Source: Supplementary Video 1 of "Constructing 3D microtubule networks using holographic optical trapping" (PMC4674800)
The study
The authors work in a cell-free flow chamber with taxol-stabilised microtubules made from purified porcine tubulin. Silica beads 2 µm across, called bead handles, are coated with a full-length human kinesin-1 mutant (hKIF5A E237A) that binds microtubules but cannot walk. The beads are meant to serve as grips that optical traps can hold and move. Bead and microtubule concentrations and the mixing time are adjusted before loading.

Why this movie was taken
It is a comparison case for the mixing step. Here bead handles were incubated for a prolonged time on a nutator (a rocking mixer) with an excess of microtubules, instead of briefly. The imaging is label-free and greyscale, in a single panel, so no colour reports a molecule; the paper favours direct brightfield, but the mode is not stated for this movie. Bright and dark rings around a bead are optical. Frame interval, scale bar and whether a trap is on are not given.

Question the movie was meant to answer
What do a bead handle and any microtubules on it look like after long mixing with excess microtubules, and how do they behave over time?

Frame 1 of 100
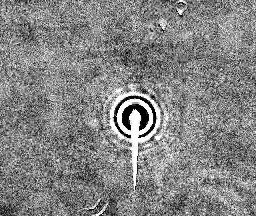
The system is a minimal, cell-free one: taxol-stabilised microtubules, which should neither grow nor shrink appreciably, and a 2 µm silica bead coated with a kinesin-1 mutant. Normal kinesin-1 uses ATP to cycle its two heads on and off the tubulin lattice and so walks along it. The E237A mutant binds but cannot walk, so each motor serves as a clamp and a coated bead has many potential attachment sites. During long mixing with excess microtubules, a bead should have many chances to capture filaments, and the authors describe the product as a microtubule aster, with filaments radiating from the bead.

The thick, tapering projection from the bead is tempting to read as a microtubule bundle, but it is probably camera overflow from the bead's saturated bright centre. Bright spikes of the same shape, axis and side come and go on beads in another movie of the same study. A lone 25 nm microtubule gives only a faint, thin line without a label, so any captured filaments are not yet resolved here. Nothing yet shows whether the bead is free, trapped or stuck to the glass.

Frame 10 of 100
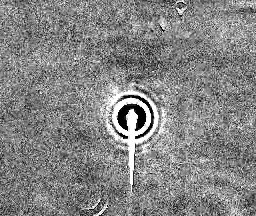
The bead handle is confined: it stays nearly in place to frame 9, then makes a small sideways shift at frame 10, about a twentieth of the width of its outer dark ring. A faint streak appears at the edge of the view at the same time, so the start of a drift may have pushed the bead; a small trap movement is also possible. Either way the bead is not rigidly fixed. Its ring pattern also changes slightly, which may reflect a small height change.

The projection lengthens to the edge of the view within a few frames and is back near its starting length at frame 10. Taxol-stabilised microtubules do not exchange tubulin like this. The projection starts at the bead's bright centre, keeps one fixed direction and moves with the bead, as overflow from a saturated spot would. No separate filament is resolved on the bead yet.

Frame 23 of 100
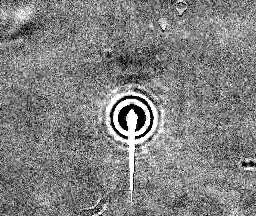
The bead handle is being held while the fluid or chamber slides past it, and it yields with the drift. Between frames 12 and 23 a blurred elongated body and a small particle both travel to the same side. They advance unevenly, slowing around frames 15 to 20. The bead sits slightly downstream at frames 13 to 14, is back near its slack position at frames 17 to 18, and is downstream again at frame 23, as a compliant trap or tether would allow. Shared, uneven drift suggests flow or stage motion rather than independent diffusion. The small fixed marks never move with this drift, so they probably sit in the optics and say nothing about the chamber.

The projection again varies in length without swinging downstream, although the drift crosses it, as camera overflow would. Shifting faint haze beside the bead could be out-of-focus microtubules, bound or drifting, but no filament is resolved. The elongated body may be a microtubule aggregate; neither passing object visibly joins the bead.

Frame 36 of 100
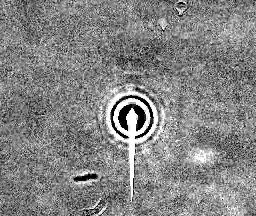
The bead handle is still held against an uneven drift, and a short rod now carried past it shows what an unattached object does here. The rod travels toward and beyond the projection, slow around frames 27 to 32 and then much faster. It turns from side-on to a compact spot and back to a rod, so it is probably tumbling freely in three dimensions through Brownian rotation and shear. Another small particle shares the slow phase and a hazy body the fast one, again favouring flow or stage motion over self-propulsion. The rod's identity is unknown: its strong contrast argues against a single microtubule, but a short aggregate, debris or a bacterium would fit.

The rod crosses the projection at frame 34 without being caught or bending it. It may pass at another depth, and microtubules need not stick to one another without a crosslinker. However, the projection runs unbroken across the rod's image, as camera overflow would. No microtubule capture by the bead's kinesins is visible.

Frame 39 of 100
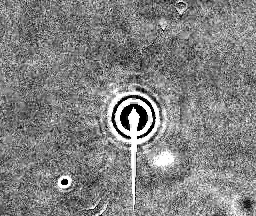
The bead handle recoils upstream after frame 36 and then stays there as the passing objects slow. A bead held by a spring-like trap or compliant tether would do this when drag eases. Thermal motion is an unlikely cause, because the shift is more than ten times the bead's scatter during the last lull in the drift.

The rod turns from side-on to oblique and then to a compact dark disc, so it is probably now nearly end-on. After frame 37 it advances less than the hazy body, which still moves steadily toward the bead. Stage motion alone would carry loose objects equally, so this mismatch favours flow that varies with depth, with slower fluid near the glass, plus Brownian motion. A swimming bacterium remains possible.

Very faint, thin lines now fan out from the bead on its downstream side, as kinesin-clamped microtubules trailing in the flow would, though they are near the noise. The hazy body becomes brighter and more compact, probably changing height, but a clear gap to the bead remains and no capture is visible. The thick projection follows the bead's shift without tilting, as overflow would.

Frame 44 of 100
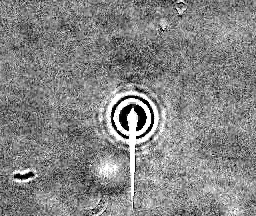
The bead handle stays held while the fluid carries a second object past it, and again its kinesin clamps catch nothing visible. The hazy body crosses the projection between frames 41 and 43 and emerges downstream, leaving the projection straight and unbroken. Its advance falters at frame 43, but the distant rod slows then too and both jump ahead at frame 44, so this is a lull in the shared drift rather than brief binding to microtubules. The body is out of focus and probably passes at another depth, so missing capture says little about kinesin's grip.

The faint fan of lines on the bead's downstream side remains, and the lines point back toward the bead. Microtubules clamped at one end and pulled straight by drag would look like this; almost nothing comparable shows upstream apart from passing haze.

The hazy body still travels farther than the rod, fitting depth-dependent flow. The rod keeps turning irregularly, as a loose tumbling object would. Its slight waist and bend suggest joined pieces, perhaps an aggregate or a paired bacterium.

The bead sits downstream as the drift quickens at frame 44, a shift well above its scatter in lulls and consistent with drag on a compliant hold.

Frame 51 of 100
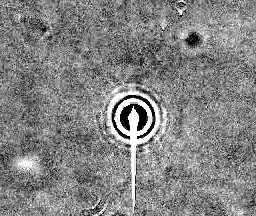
The held bead handle now gives better evidence of a springy hold. It sits farthest downstream at frame 45, when the drift is fast enough to smear the hazy body along its path. It is back upstream by frame 47, when the drift nearly stops. These shifts are a small fraction of the bead's width, but their match to drag favours a trap or compliant tether over rigid attachment or thermal jitter alone.

The rod leaves the view. The hazy body and a newly arrived dark, out-of-focus body, far apart, both stall at frame 47, speed up by frame 49, then slow by frame 51. Similar steps mean they share the same bulk flow or stage motion. A second dark body passes near the projection's far end between frames 47 and 50 without visibly sticking, though its depth is unknown.

From about frame 47 a faint thin line on the bead's downstream side keeps its place while the hazy body moves on past it. It is a candidate for a microtubule, or a few, clamped to the bead by kinesin and laid out by the flow. The thick projection stays straight across even the fastest drift, which fits camera overflow rather than a filament.

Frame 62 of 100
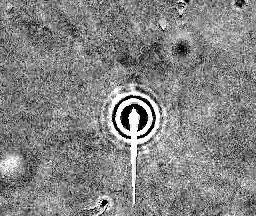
The bead handle appears to carry its own filaments: with the fluid slowed to a weak drift, faint thin lines extend from the bead's downstream side and hold their place through frame 62. They converge on the bead, while the hazy body creeps on downstream below them. Tethering explains this best, since free filaments should drift away, and the lines match what kinesin-clamped microtubules from the long mixing should look like. They are too faint to count, and streaks on other sides of the bead are less certain.

The loose objects now show random thermal motion. The hazy body and the out-of-focus dark body both creep downstream, but each briefly steps back at a different time. Two compact particles enter near opposite edges: one wanders back and forth, while the other heads inward and then moves downstream away from the projection. Such mismatched steps fit Brownian motion on top of residual flow better than stage motion alone. The bead scatters very little, so its restraint persists when drag is small.

No particle visibly reaches the bead. The thick projection shortens, lengthens by frame 57 and shortens again without changing direction, as camera overflow would.

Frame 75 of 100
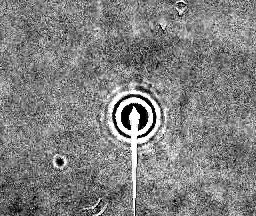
The drift past the held bead handle turns, and the bead's faint trailing filaments appear to turn with it. Until about frame 66, loose objects still move mainly across the projection. The out-of-focus dark body and the compact particle, far apart, then both turn to run parallel to it, from tip side toward bead side, fastest around frames 69 to 73. Their matching turn indicates bulk flow or stage motion rather than Brownian motion alone. Between about frames 65 and 70 the thin lines leaving the bead swing from the old downstream side toward the new one, as microtubules pivoting on or bending from kinesin clamps would. They are not resolved at the bead afterwards, and one thin streak farther out is carried away with the drift, so that streak is loose.

The compact particle nearly stops by frame 75. It changes from elongated to bent to round, so it is probably another tumbling rod or aggregate, now end-on. The dark body is carried out of view by about frame 73.

The bead shifts slightly along the new drift direction, so its hold yields and resists on both axes. The thick projection never swings, even when the drift runs from tip to base, unlike the thin lines, which marks it as probable overflow. No new capture is visible.

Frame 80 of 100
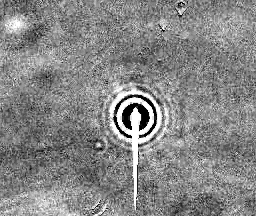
The drift past the held bead handle picks up again and swings round, now carrying loose material toward the bead. The compact particle hardly moves until frame 76. It then advances obliquely, across the projection's axis and toward the bead end, and by frame 80 mostly across. A dark, out-of-focus body entering far from it follows a similar curve, and a bright hazy body arrives on the same side, so bulk flow or stage motion is again the likely driver.

The particle fades from a dark spot, nearly vanishes, and returns as a small bright spot. This suggests a change in height through focus, so my end-on reading at frame 75 is less certain, though tumbling may contribute.

The particle ends just outside the bead's rings with a gap still visible, so binding by the kinesin clamps is not shown. The bead shifts slightly downstream, consistent with drag on a compliant hold. The projection shortens but stays straight as the load turns, adding no sign of a pivoting microtubule bundle.

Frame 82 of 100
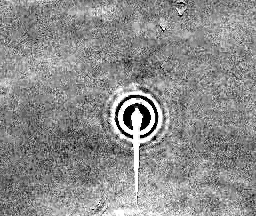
The drift past the held bead handle accelerates and now runs almost entirely across the projection. The bright hazy body advances a short way by frame 81 and much farther by frame 82, when it is smeared along its path, and diffuse haze near the projection's tip shifts the same way. The bead moves slightly downstream in two similar steps, far less than its surroundings. This repeats the response to fast drift around frame 45, now toward the opposite side, and again fits drag stretching a compliant hold.

The compact particle beside the bead's rings disappears by frame 81. If it kept pace with the hazy body, it would then lie near the base of the projection, where the rings could hide it, and afterwards motion blur or defocus could erase it. It does not clearly reappear downstream, so capture by the kinesin clamps can be neither shown nor excluded.

No trailing filament is resolved on the new downstream side. Microtubules on the bead could still be out of focus or blurred as they turn. The thick projection follows the bead without bending under this stronger crossflow, as camera overflow would.

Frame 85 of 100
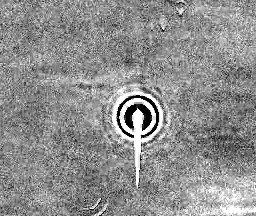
The held bead handle yields further as fast drift continues across the projection. It hovers through frame 84, then shifts downstream at frame 85. A newly arrived elongated body, smeared along its path, makes its largest advance in that same step. Haze near the projection's tip and a bright hazy body on the opposite side of the bead also travel downstream, so flow or stage motion is again the likely driver. The bead's step fits increased drag on a compliant trap or tether. It is more than ten times the bead's scatter in the weak drift of frames 53 to 61, so thermal motion alone is unlikely.

The elongated body may be an aggregate or debris; blur prevents its identification as microtubules. It is approaching the bead's outer rings but remains mostly upstream, so its encounter with the kinesin clamps is unresolved.

The projection shortens progressively without swinging. Taxol-stabilised microtubules should not depolymerise this quickly. For camera overflow, a slight change in bead height or focus could shorten it by reducing saturation at the bead's centre.

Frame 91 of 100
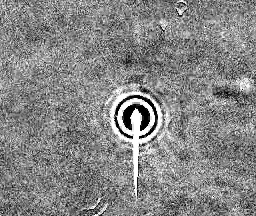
The bead handle keeps its place while the body that was approaching it passes and escapes, so the unresolved encounter ends without lasting capture. The body moves around the bead's outer rings, on the side opposite the projection, until frame 88. It barely advances by frame 89, then speeds away, smeared along its path, at frame 90. Two other objects far from the bead also slow by frame 89, though less obviously, so a lull in flow or stage motion probably explains most of the pause. A brief kinesin contact cannot be excluded, but nothing shows attachment. The body's change from a streak to a ring suggests tumbling or a change in height.

The bead drifts slightly upstream through frames 88 to 89, shifts downstream at frame 90 with the fast drift, and returns by frame 91. This again fits a compliant hold, although the shifts are small.

The projection lengthens until about frame 88, then shortens and partly recovers, without swinging. Such reversible change still favours camera overflow over microtubule growth or pivoting.

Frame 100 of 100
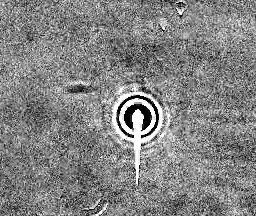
A thin, flow-aligned line trails downstream from the held bead handle and stays there to the end, the clearest sign yet that the bead carries a microtubule or small bundle. By frame 92 it leads from near the bead's outer rings toward the body that has just passed. By frames 93 to 94 it reaches the view's edge, and it settles more nearly parallel to the drift. It fades somewhat after frame 95 but can be followed in nearly the same place through frame 100, while a loose body is swept well downstream between frames 93 and 96. A free filament should be carried off in the same way, so one end is probably clamped by kinesin, although the rings hide the junction. Whether the passing body pulled the filament into view or was briefly stuck to it is unclear.

The next dark body approaches from upstream, changing from elongated to compact and back as a tumbling object would, but does not reach the bead. The bead steps downstream at frame 96, recovers by frame 98 and shifts again at frame 100, again fitting a compliant hold; a long trailing filament would add to its drag. The thick projection shortens at both shifts without aligning with the flow, so camera overflow remains its likely explanation. The movie ends without a clear new capture.

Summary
In this cell-free system, E237A kinesin-1 on a silica bead should clamp taxol-stabilised microtubules without walking along them. The bead handle stays held for the whole movie while loose material drifts past. The drift crosses the projection until about frame 55, is weak near frame 62, turns along it by frames 66–75, then crosses it in roughly the opposite direction from about frame 80. The bead is displaced downstream each time, toward one side at frames 24, 36 and 45 and toward the other at frames 82–100, and recoils when the drift stalls (frames 17–18, 47 and 91). A compliant trap or tether explains this best. Faint thin lines trail from the bead on its downstream side: a weak fan at frames 37–44, steadier lines at frames 47–65 that swing as the drift turns (frames 65–70), and a long line at frames 92–100. These are probably microtubules clamped to the bead. Passing rods and hazy bodies tumble or change height, and none visibly stays on the bead. The thick projection is almost certainly camera overflow.

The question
The authors describe the product of long mixing as a microtubule aster, and the movie supports filaments on the bead but shows them only faintly. The lines converge toward the bead, keep their place while loose objects drift by, and lie downstream under opposite drifts. Tethered filaments explain this better than drifting ones. Their number, and whether each is one microtubule or a bundle, cannot be read, and a full radial aster is not resolved. The obvious projection is not part of it: it keeps one direction under every drift, and similar spikes come and go on beads in another movie of the study. The bead itself stays held and yields slightly to drag. The other movies show faint, straight single microtubules between beads, but they are not a matched short-mixing test, so the effect of mixing time cannot be measured here.

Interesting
First, the trailing lines switch sides with the drift (frames 37–65 against 92–100), as filaments clamped at one end would. I am fairly confident of tethering for frames 52–62 and 92–100, less so for the earlier fan and the swing, which are near the noise. Fluorescent tubulin and deliberate flow reversal would test it.

Second, the bead shifts downstream under opposite drift directions, by many times its scatter in weak drift (frames 53–61). The hold probably acts like a spring; I am confident of compliance, but not whether a trap or a kinesin–microtubule tether to the glass supplies it. Switching the trap off, or calibrating stiffness with known flow, would separate these.

Third, short rods tumble and pass without visible capture (frames 27–44, with similar bodies later). They could be microtubule aggregates from prolonged mixing, debris or bacteria; tubulin and DNA labelling would identify them. Passing at another depth may explain the lack of capture, as could kinesin sites already occupied by microtubules. Bringing trapped beads into contact with labelled microtubules after short and long mixing would test this.

